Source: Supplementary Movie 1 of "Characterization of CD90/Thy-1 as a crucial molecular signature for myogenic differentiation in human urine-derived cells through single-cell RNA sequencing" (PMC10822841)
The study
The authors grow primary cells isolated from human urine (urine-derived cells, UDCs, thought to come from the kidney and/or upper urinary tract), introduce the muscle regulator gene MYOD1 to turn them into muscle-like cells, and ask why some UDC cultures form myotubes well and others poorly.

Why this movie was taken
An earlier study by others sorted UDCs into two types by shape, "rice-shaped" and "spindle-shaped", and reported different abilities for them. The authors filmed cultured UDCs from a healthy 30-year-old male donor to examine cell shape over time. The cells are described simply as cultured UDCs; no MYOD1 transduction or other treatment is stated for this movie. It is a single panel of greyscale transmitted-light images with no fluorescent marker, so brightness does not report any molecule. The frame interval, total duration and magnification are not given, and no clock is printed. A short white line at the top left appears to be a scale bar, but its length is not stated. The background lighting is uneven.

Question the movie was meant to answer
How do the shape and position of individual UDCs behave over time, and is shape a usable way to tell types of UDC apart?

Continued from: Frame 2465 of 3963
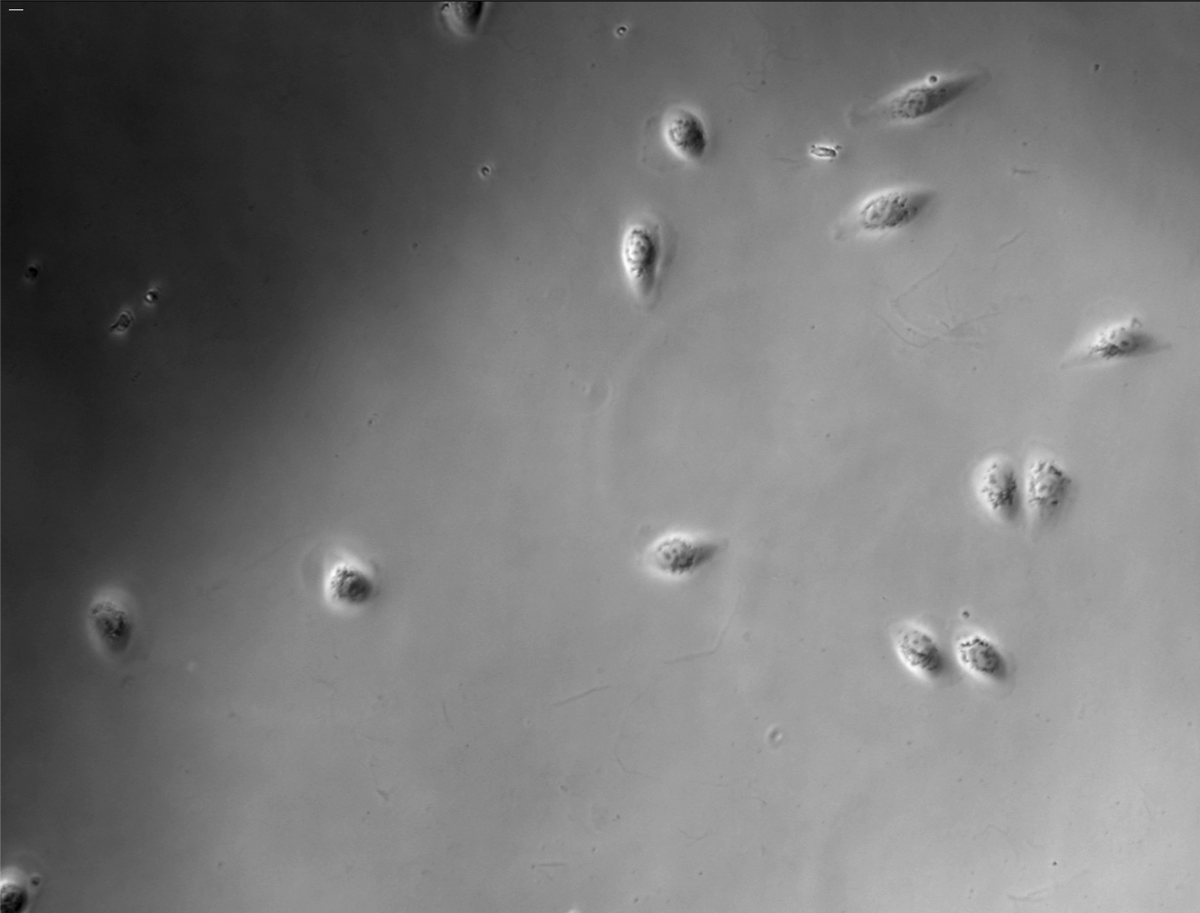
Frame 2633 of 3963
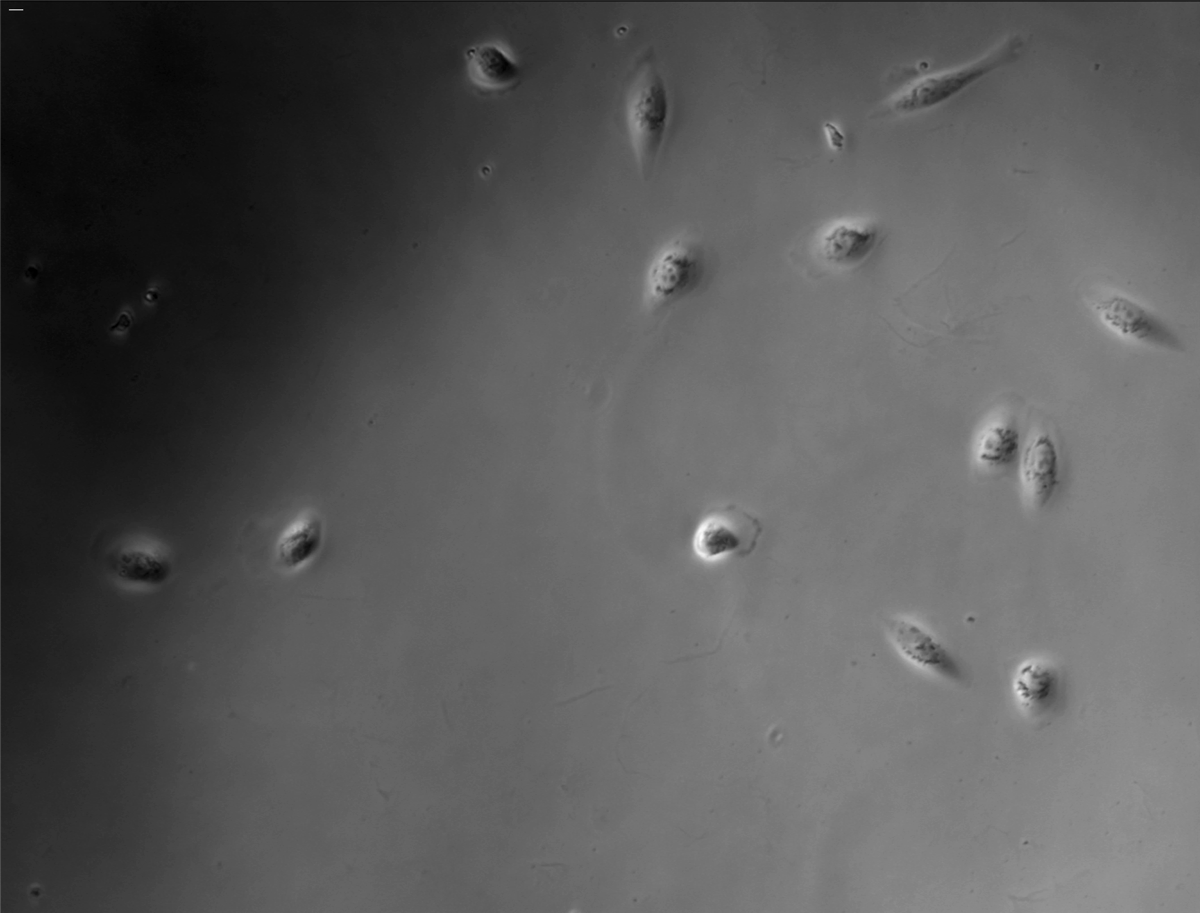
The cells are still migrating without visible division, and one shows how long processes arise and the traction they exert. The uppermost right-hand cell extends a thin process that meets a loose particle, broadens into a small fan there, then withdraws, leaving the particle displaced and turned. The process probably adhered and pulled on it before letting go. The cell was a long spindle while anchored at both ends, then shortened on that side, so here shape follows attachment.

The mid-field cell reverses polarity: its tapered end sprouts a small lamella, then the body contracts into a bright, compact form behind a ruffled front and shifts that way. A tail has apparently become a front.

The lower right-hand pair drifts apart, one narrowing into a spindle-like lens and the other rounding, confirming that their closeness was temporary. The other close pair remains together as one member narrows. Near the top, one oval cell becomes a spindle while the tapered cells around it shorten, again without a shared cue.

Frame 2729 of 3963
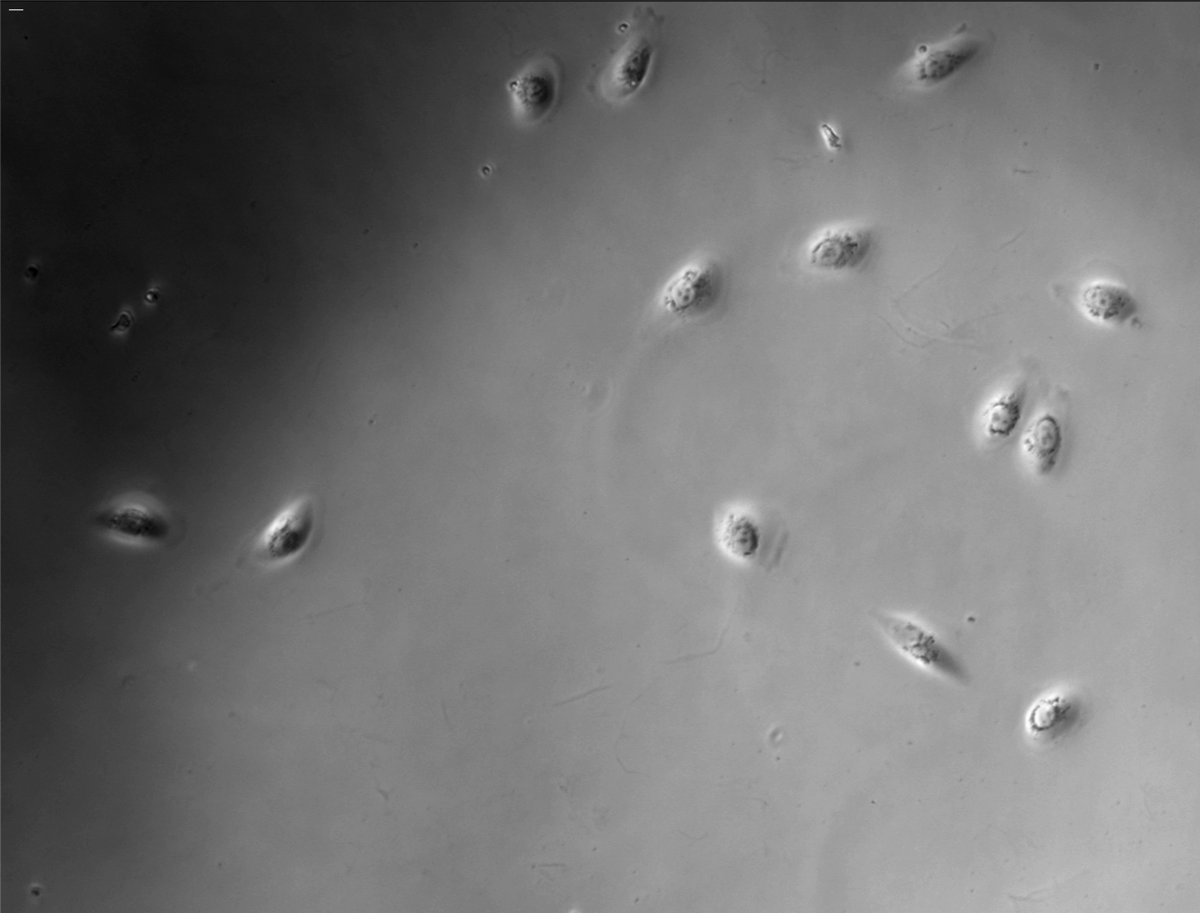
The cells keep migrating without visible division, and several spindles shorten because one end lets go. The uppermost right-hand cell steadily draws in its long process and ends as a short lens with a small ragged front. The spindle near the top edge shortens as its body moves up behind a growing lamella, probably because rear adhesions released while actin assembly held the front. At the right edge, a tapered cell keeps its tail until late, then rounds to an oval with a small knob at the old tail, perhaps a last adhesion.

The mid-field cell loses its bright halo and shifts toward its ruffled front as a single body, so its compactness was contraction rather than mitosis. The leftmost cell goes the other way, from oval through round to a narrow lens as it moves.

The close right-hand pair advances side by side, each cell with a process ahead, perhaps sharing a local cue. The lower right lens barely changes, so elongation can persist for a while.

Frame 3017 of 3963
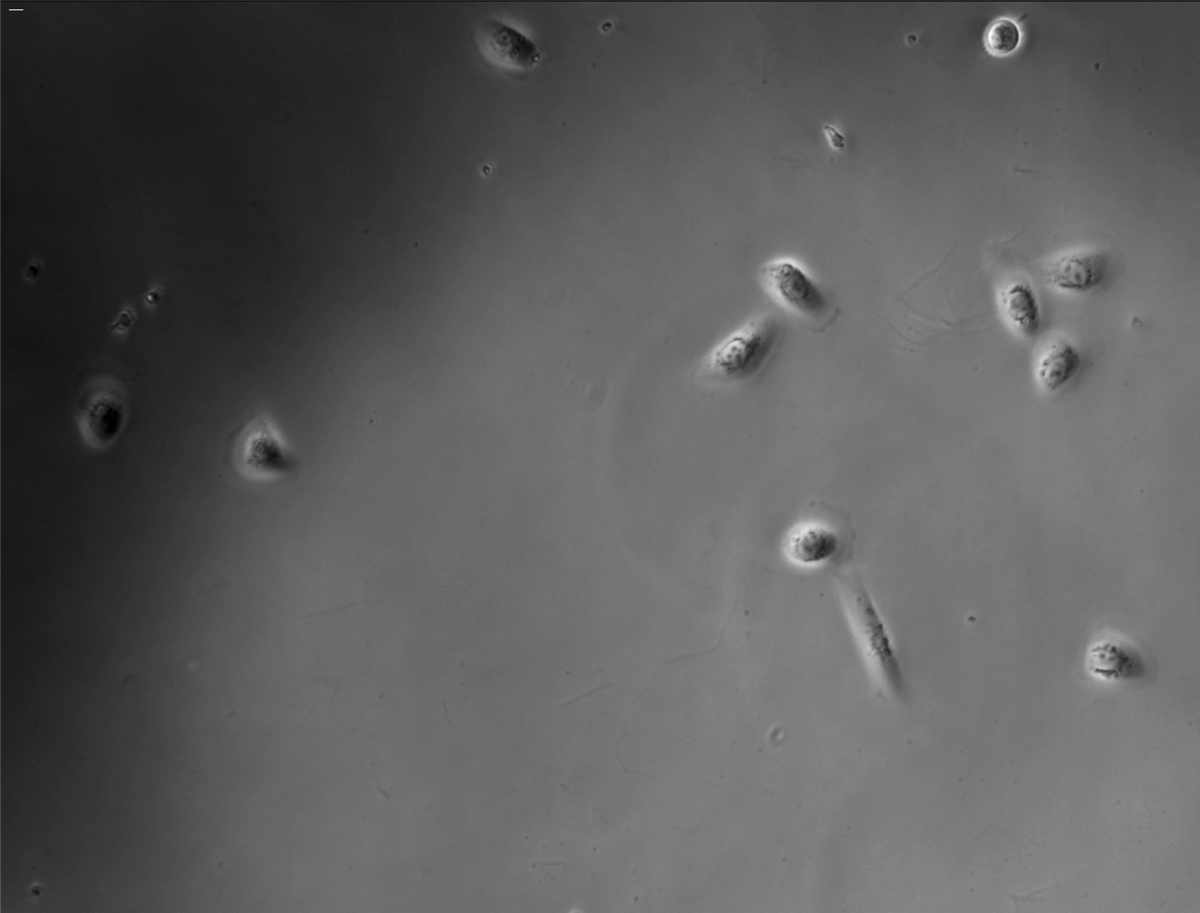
The uppermost right-hand cell is probably entering mitosis. It crawls to the top edge, shortens to an oval and narrows into a lens, then abruptly becomes an intensely haloed sphere. This matches the rounding before the earlier confirmed division, when adhesions are probably dismantled and the cortex stiffens, but no furrow is visible yet.

The lower right lens, which had seemed stable, shortens into a plump oval, swings its long axis round and then stretches into one of the longest spindles so far. Its upper process ends at the lamella of the compact mid-field cell, though contact is unclear. Probably that front kept pulling against a rear still anchored.

The left-hand cell nearer mid-field runs the cycle twice, from narrow lens to round, to tapered with a process, to compact, without dividing. The close right-hand pair migrates up to the right-edge cell, making a loose trio, and the two upper mid-field cells also converge. These clusters form by migration, so neighbours need not be sisters.

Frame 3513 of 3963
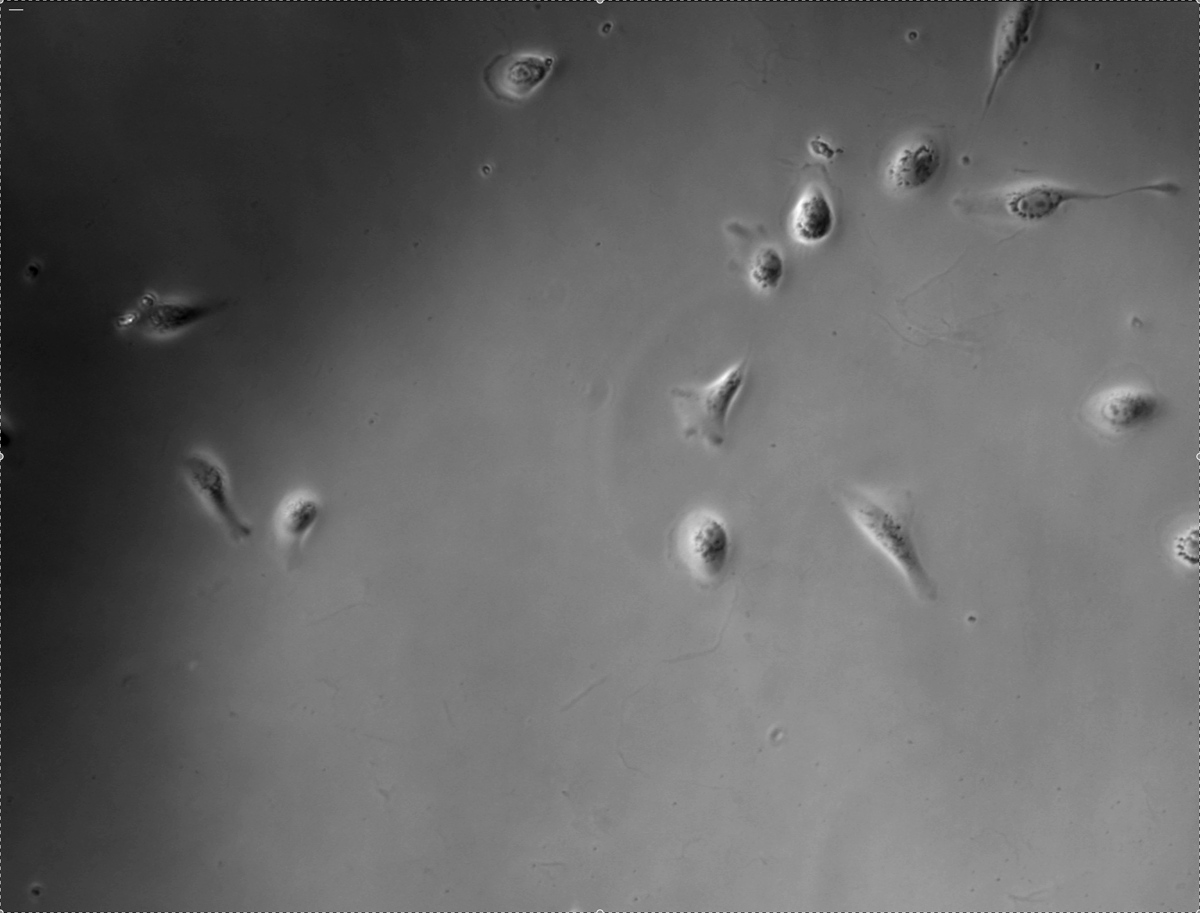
Four cells divide in this interval, so the culture has entered another burst of division. The haloed sphere at the top edge splits first, confirming mitosis, and a daughter stretches into a spindle there. The two left-hand cells then each contract to a bright, smooth sphere and split into daughters that respread with lamellae. In the upper mid-field pair, one cell draws out a long tail, then becomes two small, haloed bodies. A speck remains where the tail tip was, probably membrane torn off as the cell contracted. These sisters spread end to end and part, one a compact oval, the other triangular with a fan-like lamella.

The long spindle below them is a useful contrast: it collapses to a bright body with a ragged lamella, yet re-elongates, rounds and ends spindle-like as one cell. Rounding alone therefore does not predict division.

The right-hand trio disperses without dividing: one becomes a spindle with a very long process, probably pulled against a distant adhesion, while the others stay mostly oval. Shape again tracks motility and the cell cycle.

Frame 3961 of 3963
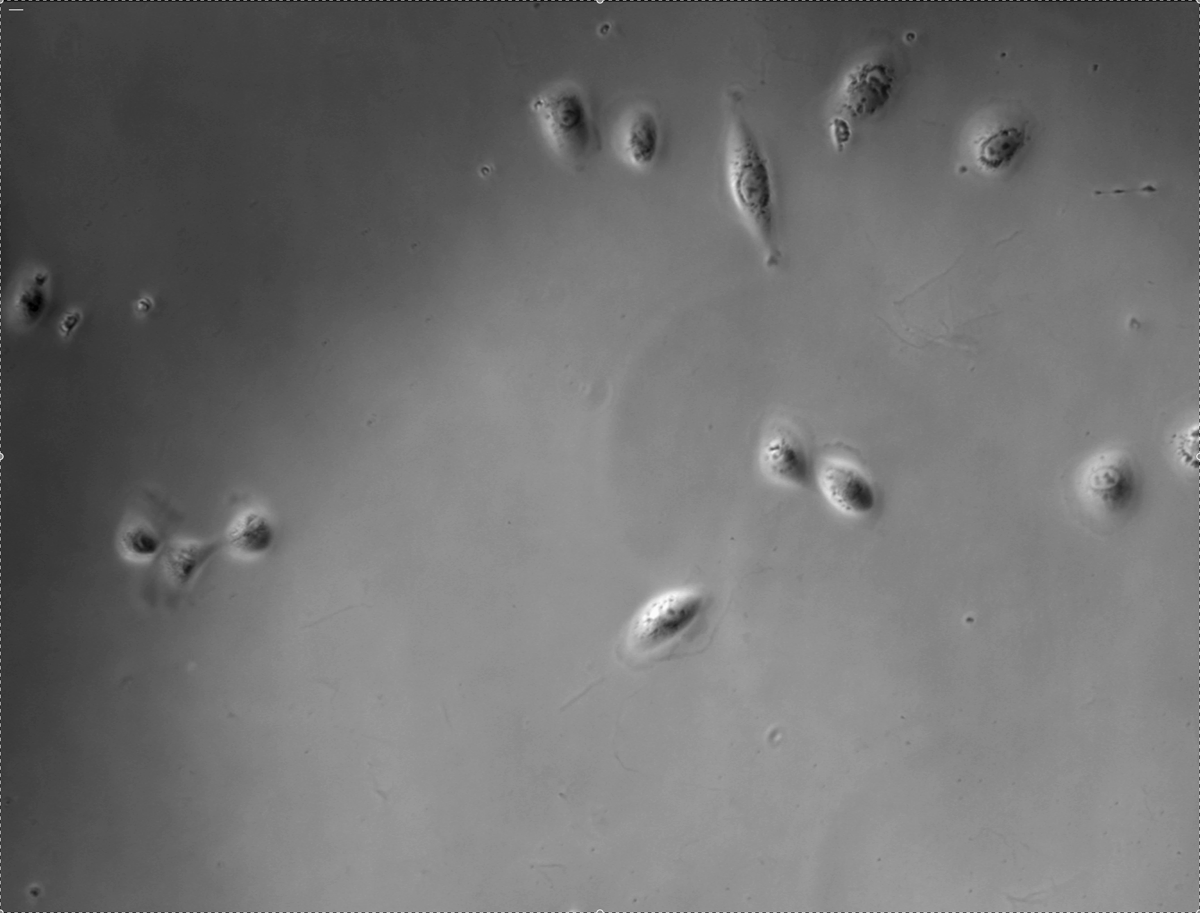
The long-process cell gives up its spindle form, showing how anchorage sustained it. Its process thins and loses its link to the body, leaving a beaded strand on the dish. The distant end was probably still adherent when tension broke the membrane, supporting my earlier guess of a far adhesion. The body draws in its opposite process more slowly and ends oval.

A cell to its left does the reverse. This is the larger partner in the upper mid-field pair, the one that did not divide when its neighbour did. It moves as a compact oval with a curved lamella, then late on stretches into a two-ended spindle, still without dividing. The lower spindle persists through most of the interval, then rapidly shortens to an oval beside the formerly triangular daughter, itself now compact.

At the left, an incoming cell joins the two there, forming a trio by migration. No division is evident. Through to the movie's end, cells interchange rice and spindle forms, so a single-time shape does not reliably identify a type, though lasting molecular differences remain untested.

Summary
These urine-derived cells crawl separately over a sparse dish, and their outlines follow adhesion, polarity and the cell cycle. A front lamella leads and the body follows, probably through actin assembly and actomyosin contraction. Strong pull between two anchored ends probably makes a spindle; release of one end shortens it. Times are frame numbers, since no interval is given. A compact cell became a spindle by 601; by 961 its tail had broken, it had rounded and it had divided, within a few frames of a second cell near the top edge. Their daughters had separated by 1257. Another former spindle divided by 1689. Three cells rounded together by 1729 and had divided by 1961; one daughter became a long spindle while its sister stayed round, a difference that had gone by 2465. Cells then migrated without visible division until one rounded by 3017, and four divided by 3513. By 3961 one spindle had torn from its distant process and become oval, another had shortened, and an oval cell that had not divided in the latest burst had newly elongated. Loose clusters formed mainly by migration.

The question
Individual cells change position and switch between "rice" and "spindle" forms, so shape at one moment is not a usable way to type them. The movie answers this clearly for these cells. The same cell goes compact to spindle (1–649), then rounds and divides (by 961) into cells that become small and oval (1257); another former spindle divides by 1689; sisters differ by 1961 and then converge by 2465; interconversion continues to 3961. Position also misleads, because close pairs at 2465 formed by approach. The answer is partial for cell types: one donor and few cells are shown, some cells elongate rarely, and no molecular marker or myogenic test excludes lasting differences.

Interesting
First, divisions cluster: two cells by 961, three by 1961 and four by 3513. Lineage offers an explanation for the last group. Followed back, its four dividing cells are the four daughters of the two cells that divided together by 961, each about 2,200–2,450 frames later, so shared timing passed through one cell cycle may suffice without a new culture-wide stimulus. I am fairly confident of the lineage, though brief contacts leave some room for error; why the first two cells coincided is unknown. A FUCCI reporter, before and after medium change, would test it.

Second, cells leave material behind and pull on their surroundings. A cell dragged a loose particle along (by 2465) and later pulled on it again through a long process (2633). Tails broke and left a speck (by 961 and by 3513) or a beaded strand (3961). Strong rear adhesion could tear membrane, or the strand could resemble retraction fibres, whose local swellings form migrasomes in other cells (PMC9950420). I am confident of the traction and breakage, less so of the structures. Membrane dye, a tetraspanin-4 reporter and traction-force microscopy would help.

Third, rounding has two outcomes: division (by 961 and 1961), or respreading as one cell (2465–2729, 3017–3513). The latter may be contractile collapse, although an aborted mitosis cannot be excluded. I am fairly sure of the difference in outcome. A histone reporter with ROCK inhibition would separate the causes.

